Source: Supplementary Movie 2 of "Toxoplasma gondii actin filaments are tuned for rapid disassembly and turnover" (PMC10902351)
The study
The authors purify untagged, unlabelled actin of the parasite Toxoplasma gondii (TgAct1, made in Sf9 insect cells) and study its assembly in vitro by fluorescence microscopy, biochemical assays and cryo-electron microscopy, comparing it with skeletal muscle actin.

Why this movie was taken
It is a close view of individual filaments in the in vitro assay; there are no cells. TgAct1 monomers (16 µM) are mixed with polymerization buffer containing MgATP and put in a sealed flow chamber at 37 °C. NEM-treated myosin on the surface and methylcellulose in the buffer are present; the myosin holds filaments in the imaging plane. The grey signal is 25 nM actin chromobody fused to EmeraldFP, which binds actin filaments; the actin itself carries no dye. Single epifluorescence panel, 100x objective, with black bars at the sides. Image width 21 µm. Playback is 100x; the methods give one image every 5 s for this assay. No clock or scale bar is visible in the first and last frames, and filament ends are not marked for polarity.

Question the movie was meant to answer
How do individual TgAct1 filaments, and each of their two ends, behave over time under these conditions?

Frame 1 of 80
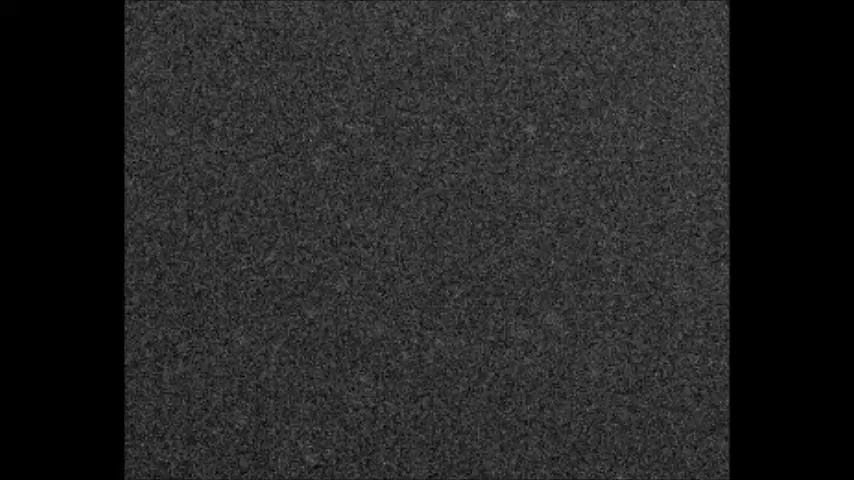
TgAct1 is still almost entirely unassembled here, or assembled only into pieces too short or too mobile to detect: the actin chromobody-EmeraldFP gives an even, grainy haze with no filament in it. A few slightly brighter specks could be tiny oligomers or probe clusters, but they barely rise above the noise.

The system is a pure actin solution switched on by MgATP buffer. In actins generally, monomers must first form an unstable nucleus, a slow step, and then add quickly to its two unlike ends. The barbed end exchanges subunits faster than the pointed end, and ATP hydrolysis inside the filament, followed by phosphate release, weakens older subunits. Net gain at one end and loss at the other then gives treadmilling. Parasite actin has been described in earlier work as forming short, unstable filaments, so how long it grows and how fast each end turns over are open questions.

The actin is unlabelled, so dye cannot disturb assembly; with 25 nM chromobody against 16 µM actin, only a small fraction of subunits can carry a probe. NEM-myosin tethers filaments and methylcellulose limits their drift, so end movements can be read as subunit gain or loss. This empty field may capture a nucleation lag, but it cannot show one: it is small, the time since mixing is unknown, and filaments may already exist outside it. Whether parasite actin has a lag at all is disputed; Toxoplasma actin was once proposed to assemble without a nucleation step, whereas Plasmodium actin was found to nucleate first [PMC5610305].

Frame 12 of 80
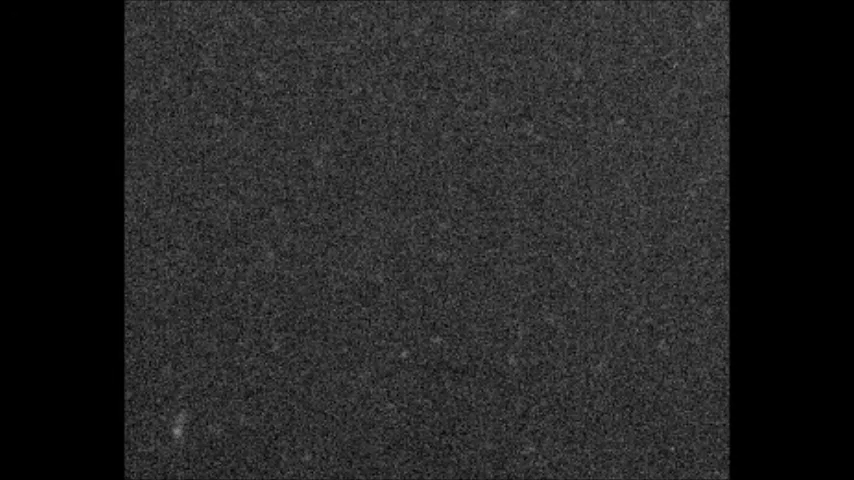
TgAct1 has begun to assemble at a single site here. A compact chromobody-bright spot settles near one corner of the field by about 20 s after the first frame. It is dimmer some 10 s later, and by about 35 s it carries a faint extension, making an object roughly 0.8 µm long. If this is a filament, that length holds about 300 subunits at actin's usual 2.7 nm rise per subunit, so elongation would already be under way. Because the spot stays in place, NEM-myosin has probably caught it.

Its brightness rises and falls, so a probe cluster, or a short filament landing from solution and wobbling in and out of focus, also remains possible. No end can yet be followed. Elsewhere only faint, transient specks appear, including one mid-field at about 20 s that is gone 5 s later. With 16 µM actin present, so few detectable filaments suggests that nuclei are rare or short-lived, or seldom caught here, rather than that monomer is lacking.

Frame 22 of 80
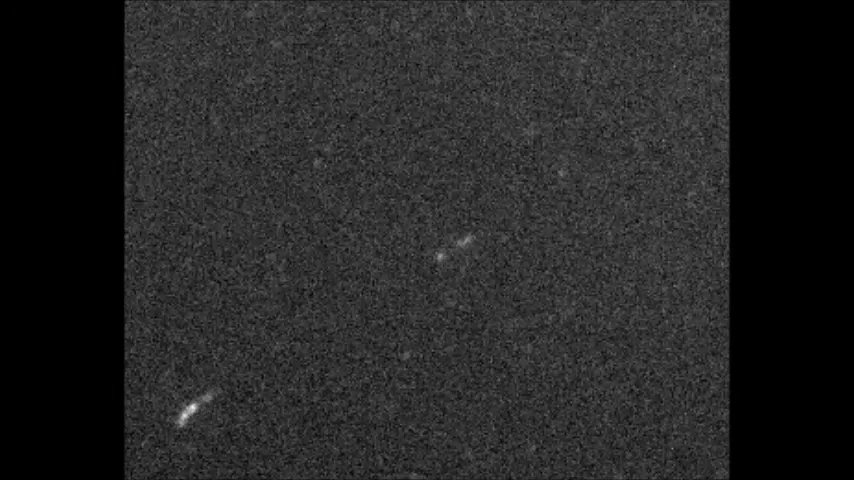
TgAct1 is now clearly elongating, which settles the earlier doubt: the caught spot was a young filament. Over about 35 s it lengthens from roughly 0.9 to 1.8 µm, a net gain of 9 to 10 subunits per second. A second filament appears mid-field about 10 s into the interval, and spans about 1.5 µm by the end. Its dim middle may be patchy probe or lost focus, so a break cannot be assumed.

Growth looks one-sided in both. The end nearer the original spot stays put at first while the other advances, by about 1.3 µm or 13 subunits per second in the first filament, so the advancing end is probably barbed. Muscle actin's barbed end would add well over 100 subunits per second at 16 µM, so TgAct1 probably adds slowly, or operates nearer its critical concentration.

At the end, the first filament's rear retreats about 0.35 µm. That could be early subunit loss, but the filament also straightens, so sliding or flexing is equally possible.

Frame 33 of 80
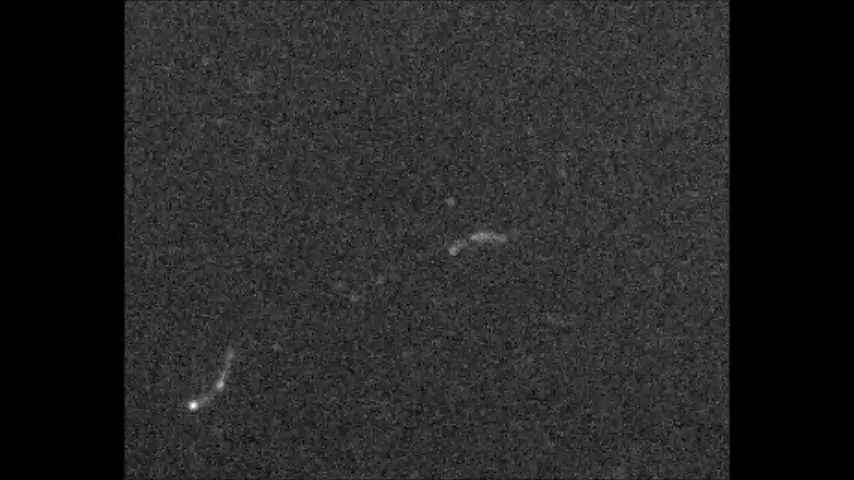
Both TgAct1 filaments now gain subunits at one end while losing them from the other, the pattern expected of treadmilling. Over about 35 s the first filament's leading end advances about 1.5 µm, or some 16 subunits per second. Its rear starts back within the first 10 s and retreats about 0.65 µm in all, averaging near 7 per second, so net length still rises to roughly 2.5 µm. The second does the same more modestly: its tip gains about 1.2 µm and it reaches about 2 µm, its rear retreating about 0.5 µm, nearly all in the second half.

A bright spot on the first filament, perhaps where NEM-myosin holds it, stays put while the stretch behind it vanishes. Whole-filament sliding therefore fits poorly, making subunit loss likelier, though a rear curled onto that spot remains possible. Since gain exceeds loss, monomer probably remains above the steady-state level; the rear is presumably an ADP-rich pointed end.

The second filament's dim middle fills in, so it was unbroken. The free leading segments bend, probably from thermal motion.

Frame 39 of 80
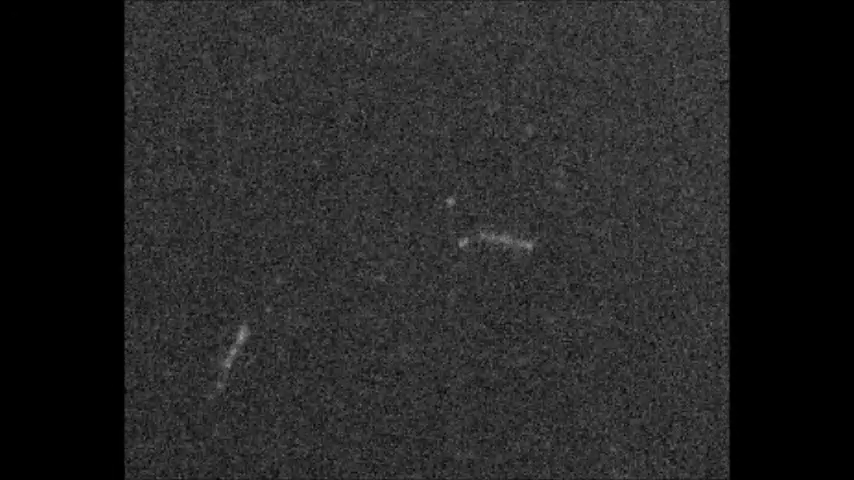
The first TgAct1 filament is now losing subunits about as fast as it gains them, close to treadmilling at constant length, while the second still grows. Over about 20 s the first filament's leading end advances roughly 0.9 µm, or 17 subunits per second. Its rear fades and withdraws about 0.9 to 1.2 µm, leaving the length near 2.5 µm.

The second filament's leading end advances at a similar rate, but its rear holds at first and then retreats only 0.3 to 0.4 µm, so it reaches about 2.5 µm. Similar front rates fit a shared monomer pool; unequal rear loss may reflect nucleotide age or tethering.

A stationary speck nearby rules out stage drift. However, the first filament's rear spot dims within 5 s and the bent filament then straightens, as if a tether let go or a curled end opened. That weakens my earlier case against sliding, which may add to its rear retreat. The second filament's net lengthening still requires assembly, and its dim stretch fills and reappears, so it is not clearly severing.

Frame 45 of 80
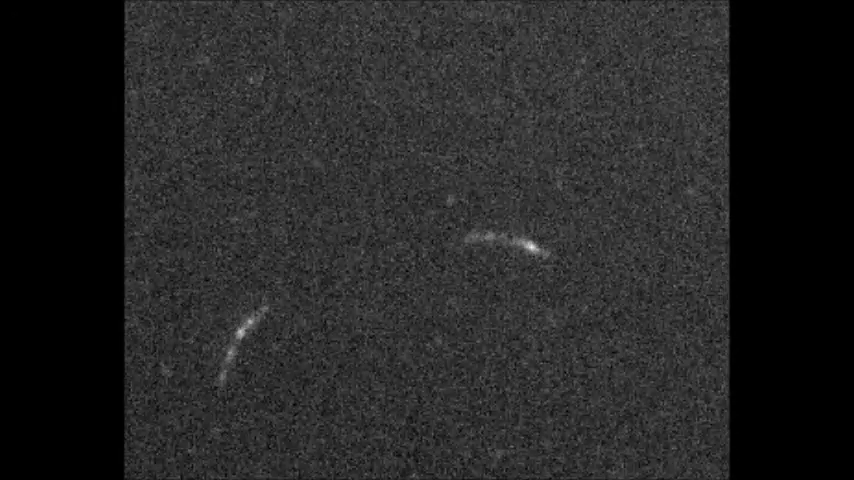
Both TgAct1 filaments are growing again, because subunit gain at the leading end exceeds loss at the rear. Each reaches about 3 µm, so the first filament's near-constant length was temporary.

The second filament's tip steadily advances about 0.6 µm past a bright spot that stays put, while its rear retreats no more than 0.3 µm, close to the detection limit. Adding new subunits beyond a probable NEM-myosin contact explains this better than sliding, and the net lengthening requires assembly. Its dim stretch has filled in, again arguing against severing.

The first filament's tip gains roughly 1 µm, mostly in one early step, and bends; its faint rear withdraws up to about 0.5 µm, then holds. A faint speck had stood where this tip arrived since long before the filament could have reached it, so it is not a defocused piece of filament. The tip merging with it probably exaggerates that step, but by the end the filament runs unbroken up to it.

Over this interval of about 20 s, leading ends gain on average about 11–18 subunits per second.

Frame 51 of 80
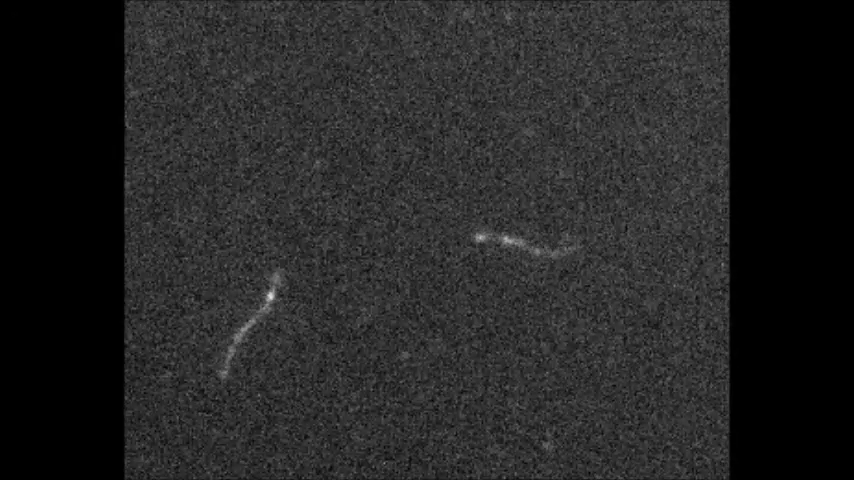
Both TgAct1 filaments keep lengthening because the leading ends gain subunits faster than the rears lose them. The second, mid-field filament shows this best. Its tip advances steadily by about 1 µm in roughly 20 s, or 18 subunits per second, while its rear retreats about 0.3 µm, leaving it near 3.7 µm.

The first filament now measures about 4.1 µm, but most of its gain appears in a single image step and its length then barely changes. About 0.9 µm in 5 s would need some 65 subunits per second, too fast beside its average. A dim tip segment probably swung into focus, and a faint speck that already stood where the tip lands may add to the step. Its rear withdraws only 0.2 to 0.3 µm, close to the detection limit.

The filament bodies hold their paths while the newer segments bend, arguing against whole-filament sliding. Bright spots fade and appear elsewhere along both filaments, so those I treated as lasting NEM-myosin contacts are better read as transient contacts, probe clusters or focus changes.

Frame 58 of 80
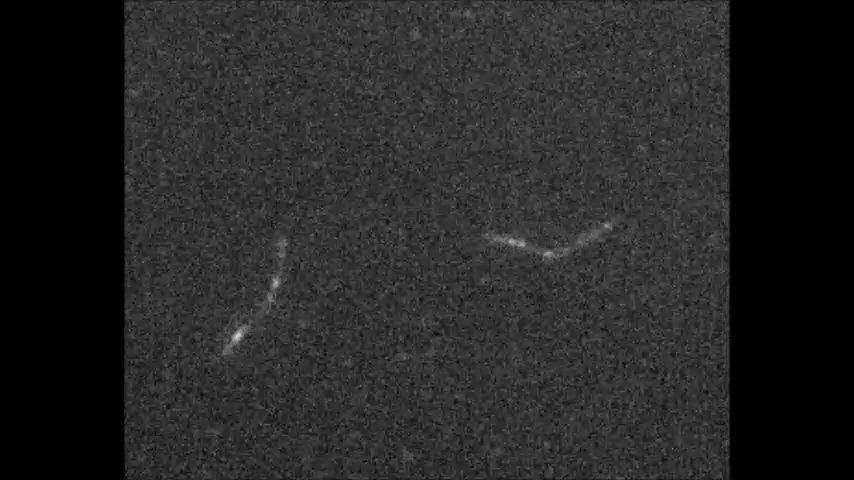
Both TgAct1 filaments still lengthen because their leading ends gain more subunits than their rears lose. The second filament gains about 1.4 µm beyond a stationary bright kink in about 25 s, roughly 20 subunits per second. Its rear withdraws only about 0.3 µm, late and near the detection limit, so it reaches about 4.9 µm. The kink holds while the new segment swings and straightens, suggesting a surface contact, probably NEM-myosin, with growth past it. No gap opens there, so the strain of the bend has not severed the filament.

The first filament shows clearer turnover: its tip advances about 1.2 µm and its rear retreats about 0.7 µm, leaving it near 4.6 µm. Its body keeps much of its curved path, but a bright spot appears about 0.45 µm farther forward and then stays put. That could be probe rearrangement or a brief slide, so not all of its end movement is certainly turnover. Growing tips this far into the movie suggest monomer is still ample.

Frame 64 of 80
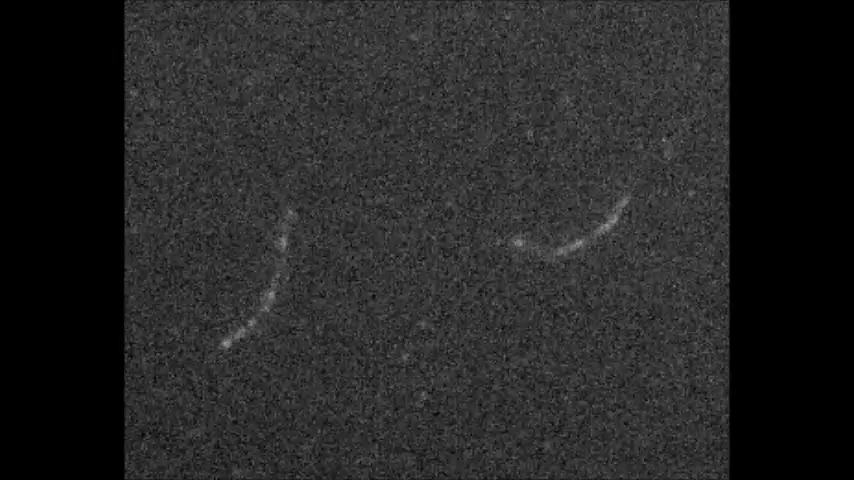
TgAct1's leading ends are still adding subunits, but the two filaments' rears now differ. Over about 20 s the first filament's tip advances roughly 1 µm in steps small enough to be assembly, about 18 subunits per second. Its rear shifts no more than 0.3 µm, within the flicker, so it lengthens to about 5.5 µm.

The second filament's tip gains about 1.1 µm, near 20 per second, while its length stays near 5 µm because its rear seems to withdraw 0.5–0.8 µm. That withdrawal comes almost entirely in the last image step. Steady loss of old subunits would not be so abrupt, and a faint trace lies beyond the bright rear spot, so dimming or lost focus may contribute.

The sharp kink has softened into a curve at nearly the same place, probably because strain relaxed or a surface contact changed. The similar, undiminished front rates suggest free monomer is not yet limiting. No new filament settles in view, so nucleation or capture here remains rare.

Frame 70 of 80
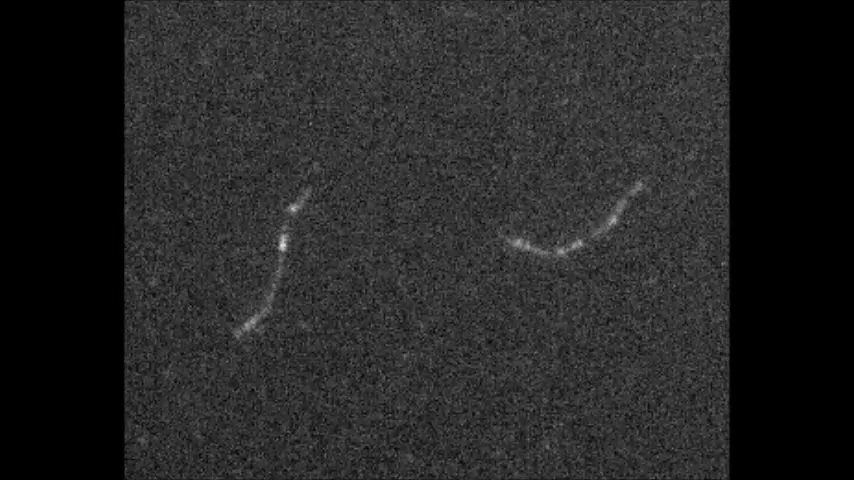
TgAct1 is still treadmilling with net growth, most clearly in the first filament. Over about 20 s its tip advances roughly 1 µm (about 19 subunits per second), while its rear withdraws about 0.5 µm early on and then holds. A bright spot along its body stays put as both ends move. That fits assembly ahead and subunit loss behind better than whole-filament sliding, and length rises to about 6 µm. A faint speck beyond the tip has stood in that place since before any filament formed, so it is not a continuation and is left out of the rate. Part of the stretch behind the tip dims and then fills in again, so the filament has probably not severed.

The second filament's tip gains about 0.7 µm, nearer 13 per second, but its newest segment swings, so true slowing is uncertain. Its rear is visible again behind the bright spot, so the abrupt withdrawal I reported last time was mostly dimming or lost focus, and the filament now spans nearly 6 µm. Rear loss thus appears intermittent and filament-specific, perhaps reflecting nucleotide age or surface contacts.

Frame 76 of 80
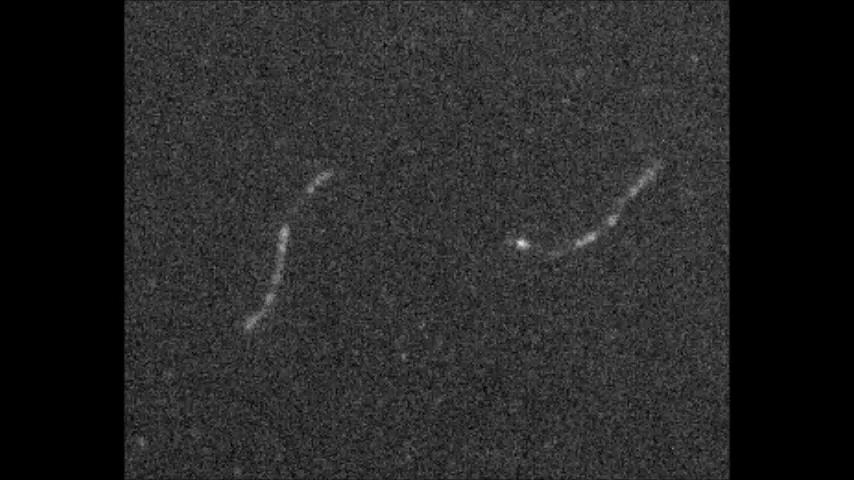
TgAct1 still assembles at its leading ends faster than it disassembles at the rears, so both filaments now approach 6.5 µm. The first filament shows turnover at both ends: its tip gains about 1 µm in roughly 20 s, averaging 18 subunits per second. Its rear withdraws about 0.4 µm early, then holds. The body keeps its path, so treadmilling with net growth still fits better than sliding.

The second filament's tip gains about 0.9 µm, but nearly all of it in the last 5 s. That would be too fast for the rates seen so far, so a dim or defocused tip probably hid earlier assembly. Its rear shift is within the flicker.

The first filament's growing segment passes beside the recurring speck, making it unlikely that this was the filament's continuation. A dim stretch now lies behind that tip; because it was continuous 5 s earlier and its parts stay aligned, probe patchiness or defocus is likelier than severing, though a break is not excluded. The largely undiminished average front rates argue against monomer depletion.

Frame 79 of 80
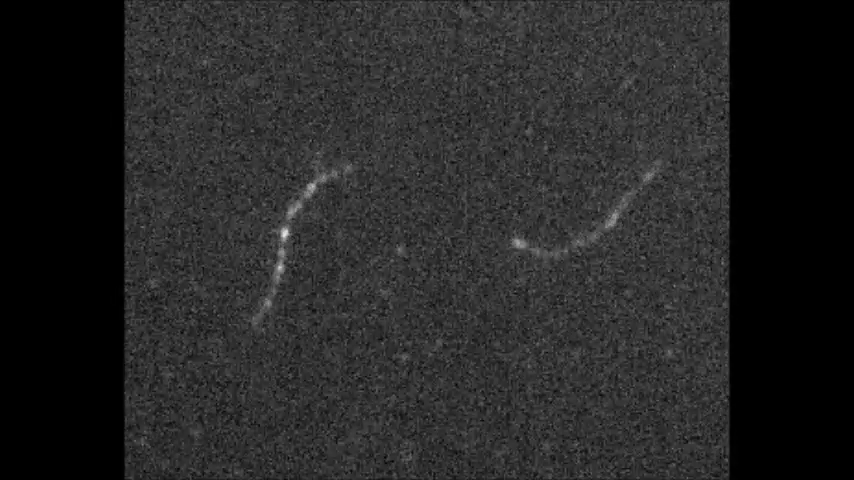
TgAct1 keeps treadmilling with net growth in the first filament, while the second shows no measurable length change. The first filament's tip adds about 0.7 µm in two similar steps, roughly 20–25 subunits per second over about 10 s, given the error on so short an interval. Its rear shifts only about 0.3 µm and also swings sideways, so real subunit loss there is uncertain. A bright spot mid-body stays put, again arguing against sliding, and length nears 7 µm.

The dim stretch behind that tip has filled in along the same path, so the break I left open last time did not happen.

The second filament's tip stands still, where about 0.5 µm was expected. A brief pause is possible, but defocus has hidden its growth before. A faint streak elsewhere may be a short new filament, seen too briefly to judge. As the movie closes, the first filament's sustained elongation suggests that monomer is still above its steady-state level, so balanced treadmilling has not yet been reached.

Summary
TgAct1 assembles here from ATP-bearing monomer without cells or regulators. Filaments gain subunits at one end and lose them at the other. Times take every third movie frame as a repeat, so one movie frame is about 3.3 s, which matches 100x playback.

No filament is visible at the start. That may be a nucleation lag, but one small field with unknown time since mixing cannot show it. The first caught spot appears by 20 s, carries an extension by 35 s, and two filaments are elongating by 70 s. From about 80–85 s both rears retreat while the tips advance. The first filament's length stalls between about 105 and 130 s, and again near 4 µm between about 150 and 175 s; the second lengthens more evenly. Both go from 2–2.5 µm at 105 s to about 4 µm at 165 s and 6–7 µm at 260 s. NEM-myosin probably holds the filament bodies while free segments swing. Neither filament clearly severs. The first filament's front rate does not fall. The second's drops to about 8 subunits per second over the last 40 s, perhaps a local pause or lost focus. Falling monomer should slow both, so monomer is probably still above its steady-state level. The movie therefore shows treadmilling with net growth.

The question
The movie answers partly. Each filament has one growing and one shrinking end. From frame 33 to frame 79, the first filament's tip gains about 18–20 subunits per second and its rear loses about 8–9. The second averages roughly 16 and 5–6, less certainly. Frames 51, 64 and 79 are clearest: the first filament's rear approaches a stretch of body that stays in place, while its tip moves away. Longer spans show rear loss that was near the detection limit in single intervals. Sliding cannot explain the net lengthening, but may add to some end movements. Barbed and pointed identities are inferred, only two filaments are measurable, and balanced treadmilling is not reached.

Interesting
1. Tips grow slowly for 16 µM actin; muscle barbed ends would add well over 100 subunits per second. Reported TgAct1 critical concentrations are about 7 µM at the barbed end and 75–90 µM at the pointed end [PMC11786770], so at 16 µM one end should gain while the other loses, as seen here. With 9 µM in excess, 19 subunits per second would also need an association rate near 2 per µM per second, several times below muscle's. This movie alone cannot separate the two; a monomer concentration series would.

2. Rears lose several subunits per second with no depolymerizing protein added, whereas muscle pointed ends in other work lose fewer than one. Speed alone does not fix polarity, because muscle ADP barbed ends lose about 6 when monomer is removed [PMC3181223]. If sliding is small, the first filament's subunits reach its rear some 60 s after assembly early on and about 120 s late. Muscle subunits release phosphate with a half-time near 100 s [PMC3181223], so many would still hold it. Fast phosphate release or weak subunit contacts could explain the speed, and surface contacts the difference between filaments. I am moderately sure of the speed, less of the difference. Vary tether density, compare ADP with phosphate or BeFx, and mark polarity with a barbed-end capper.

3. Filaments survive sharp bends, including the second filament's kink near frame 58, and dim stretches refill. This agrees with TgAct1 filaments being as stiff as muscle filaments and reaching similar average lengths, near 7 µm [PMC11786770], but contrasts with the high fragmentation rate reported for Plasmodium actin [PMC5610305]. Short parasite filaments may therefore reflect turnover or regulators more than fragility, at least in Toxoplasma. This is tentative with two filaments. Count breaks across many filaments, with controlled bending under flow and varied chromobody and methylcellulose.

